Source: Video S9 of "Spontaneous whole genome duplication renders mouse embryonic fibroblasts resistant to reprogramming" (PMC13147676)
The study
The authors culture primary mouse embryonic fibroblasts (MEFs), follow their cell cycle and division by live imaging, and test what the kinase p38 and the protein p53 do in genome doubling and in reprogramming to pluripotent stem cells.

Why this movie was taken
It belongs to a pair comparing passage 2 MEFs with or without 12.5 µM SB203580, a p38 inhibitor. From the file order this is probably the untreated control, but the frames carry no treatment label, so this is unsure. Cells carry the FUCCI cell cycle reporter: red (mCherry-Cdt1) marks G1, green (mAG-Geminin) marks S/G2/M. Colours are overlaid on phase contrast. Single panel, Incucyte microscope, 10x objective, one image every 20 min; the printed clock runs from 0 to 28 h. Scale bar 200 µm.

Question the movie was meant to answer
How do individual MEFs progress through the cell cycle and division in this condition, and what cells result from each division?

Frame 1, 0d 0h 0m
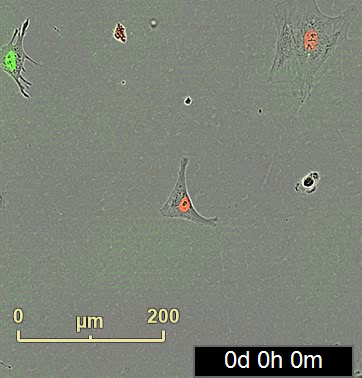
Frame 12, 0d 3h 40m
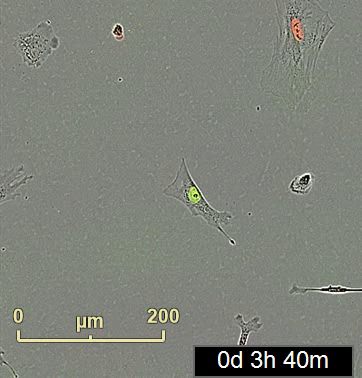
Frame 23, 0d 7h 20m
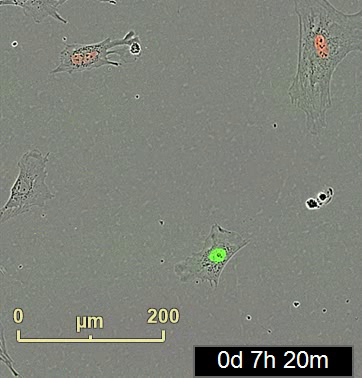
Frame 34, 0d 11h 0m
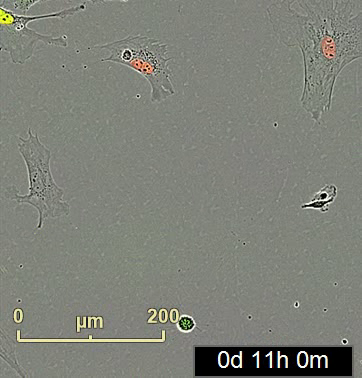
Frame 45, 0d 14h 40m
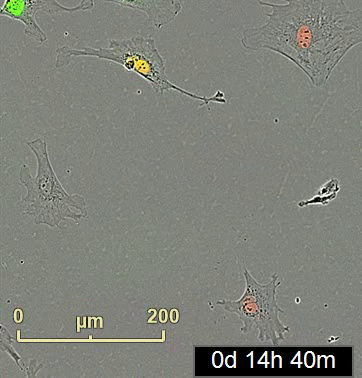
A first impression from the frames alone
A cell that fails division twice carries a captured corpse-like body beside its nuclei until its second mitosis. Seen: a refractile body, roughly 10-15 µm across and Cdt1-coloured at first, fades by about 4h. The binucleate cell touches it with a process at about 6h20-7h20. From 8h it sits inside the cell outline, against or over the nuclei, for about 18 h, changing sides but never lost. After the second mitosis a similar body lies at the cell margin (27h40) and then just outside the outline (28h). Inference: the fading signal and refractile shape suggest a dead reporter cell or its fragment, engulfed or held on the surface. Established: live cells internalised by entosis can block the host's cleavage furrow and cause binucleation. A large cargo might therefore have contributed to the second failure. It cannot explain the first failure, which came before contact. The notes do not mention this body.

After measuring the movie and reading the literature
Dividing fibroblast carries dead-cell remnant for eighteen hours
One fibroblast with two nuclei picked up what looks like a dead-cell remnant, carried it unshrunken beside its nuclei for about 18 hours and was separated from it around its next division; of four such loaded divisions seen, two ended in one cell and two in two cells, so a role of the cargo in failed division cannot be told from these movies.

What cannot be settled comes first. These are phase images without depth, so whether the body is inside the cell is untested. Whether cargo alters division needs unselected counts, which the published movies do not give.

What is seen is clear in one cell. A small refractile body carries red Cdt1 signal that falls over 4 h and then vanishes in one 20 min step, while another cell's nucleus stays red. I infer a dying reporter cell or fragment that leaked. The left-edge fibroblast fails its first division before meeting it. Its process touches the body at about 6h20, and by 8h20 the body lies at the nuclei. It stays for about 18 h, crossing the nuclei several times and sometimes projecting at the cell edge, without measurable shrinkage. After rounding, a matching body is at a neck of the cell and then outside; three frames between are unresolved.

Capture and carriage are therefore well supported. Surface or partial wrapping is my preference at 60%, from the edge projection, mostly undiminished cytoplasmic halo and later position outside. Lower halo at f44 and f74 and a green dip at the body in cytoplasm at f72-73 point the other way. Entosis is unlikely: no crescent nucleus.

The count does not decide the effect on division. Four loaded mitoses were seen: two ended in one cell (main, probable; MOESM3 centre) and two in two cells (MOESM3 upper-left, sister partly off frame; MOESM12). Unloaded, both main-movie mitoses fail, the MOESM4 cell does not divide, and both MOESM12 mitoses divide. MOESM12 is by file order the p38 inhibitor movie. Outcome follows the movie, not the load. Cargo is neither required for failure nor always enough, but a contribution in some cells is not excluded. The second failure itself is probable only: one red region at the end, 80 min after rounding.

The source paper does not discuss the bodies; Figs 1, 3, S3 and S5 do not analyse them. The nearest paper opened, PMC2535564, shows macrophage-like cells dividing with particles inside, and fibroblast engulfment of dead cells is long known. What is left as new is one well recorded carriage in a binucleate MEF: an ordinary event. Z-stacks and counts of loaded against unloaded divisions would settle the rest.

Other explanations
1. Full engulfment then extrusion around mitosis: about 35%. For: fibroblasts are known to engulf apoptotic cells; juxtanuclear transport fits. Against: no shrinkage in 18 h, cytoplasmic halo mostly undiminished, body outside at the end. Not separable from surface carriage here.
2. Entosis of a live cell: under 5%. Reporter lost and non-spread before contact; no clear vacuole or crescent nucleus, the hallmark in PMC10907354.
3. Cargo contributed to the second failure: about 12%. For: the body lies at the neck of the cell at f84, and a second loaded cell fails: in MOESM3 the centre cell picks up a small body at f40, carries it by the nucleus to f49, has it at its margin at f50-53, rounds with a small body attached at f54 and is binucleate by f57-62. Against: the MOESM3 body is smaller and was at the margin before rounding; MOESM12 and MOESM3 upper-left loaded cells divide; unloaded cells fail in the same movie; the first failure preceded contact. MOESM12 is probably the inhibitor movie, where failure is rare, so its loaded division is weak evidence for untreated cells.
4. Bodies confused: under 5% in f1-80; about 10% across f81-83.
5. Drift or display artefact: excluded, the body follows the cell.

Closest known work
Nearest: PMC2535564 (opened in passages). Macrophage-like cells divide with intracellular yeast or beads; extrusion of yeast before and after mitosis, none for beads. Same: cargo carried to mitosis, division possible. Differs: professional phagocyte, intracellular proven. Left as new: only that a FUCCI MEF, already binucleate, carries a large corpse-like body for about 18 h.
PMC5712531 (abstract passage opened): fibroblasts have long been known to engulf apoptotic cells; fly ovary review, no mitosis link.
PMC10907354 (passages): entosis review; crescent host nucleus, can block cytokinesis. Live inner cell, unlike here.
PMC9816111 (passages): entosis-like structures in Pals1 mutant progenitors, mitosis 76 versus 55 min, abnormal cytokinesis. Mutant neural tissue.
PMC5127043 (search abstract only): 30 nm beads induce binucleate macrophages; not opened.
The original entosis/cytokinesis paper was not returned.

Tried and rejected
My first draft said loaded cells divide and gave 85% to no effect. Checking the MOESM3 centre cell found a loaded cell that fails, so this was cut to cannot tell. Halo as an immersion test: confounded over nuclei, mixed over cytoplasm. Chroma under the body: core 24-52 falls within the range of its surroundings, no verdict; in cytoplasm at f72-73 the core (11, 15) is below the ring median (19, 29), which could mean green cytoplasm is displaced and so mildly favours an internal body. Automatic tracking slipped at f18, f39 and f57, so hand anchors were used. Furrow position in f81-83 unresolved at 20 min.

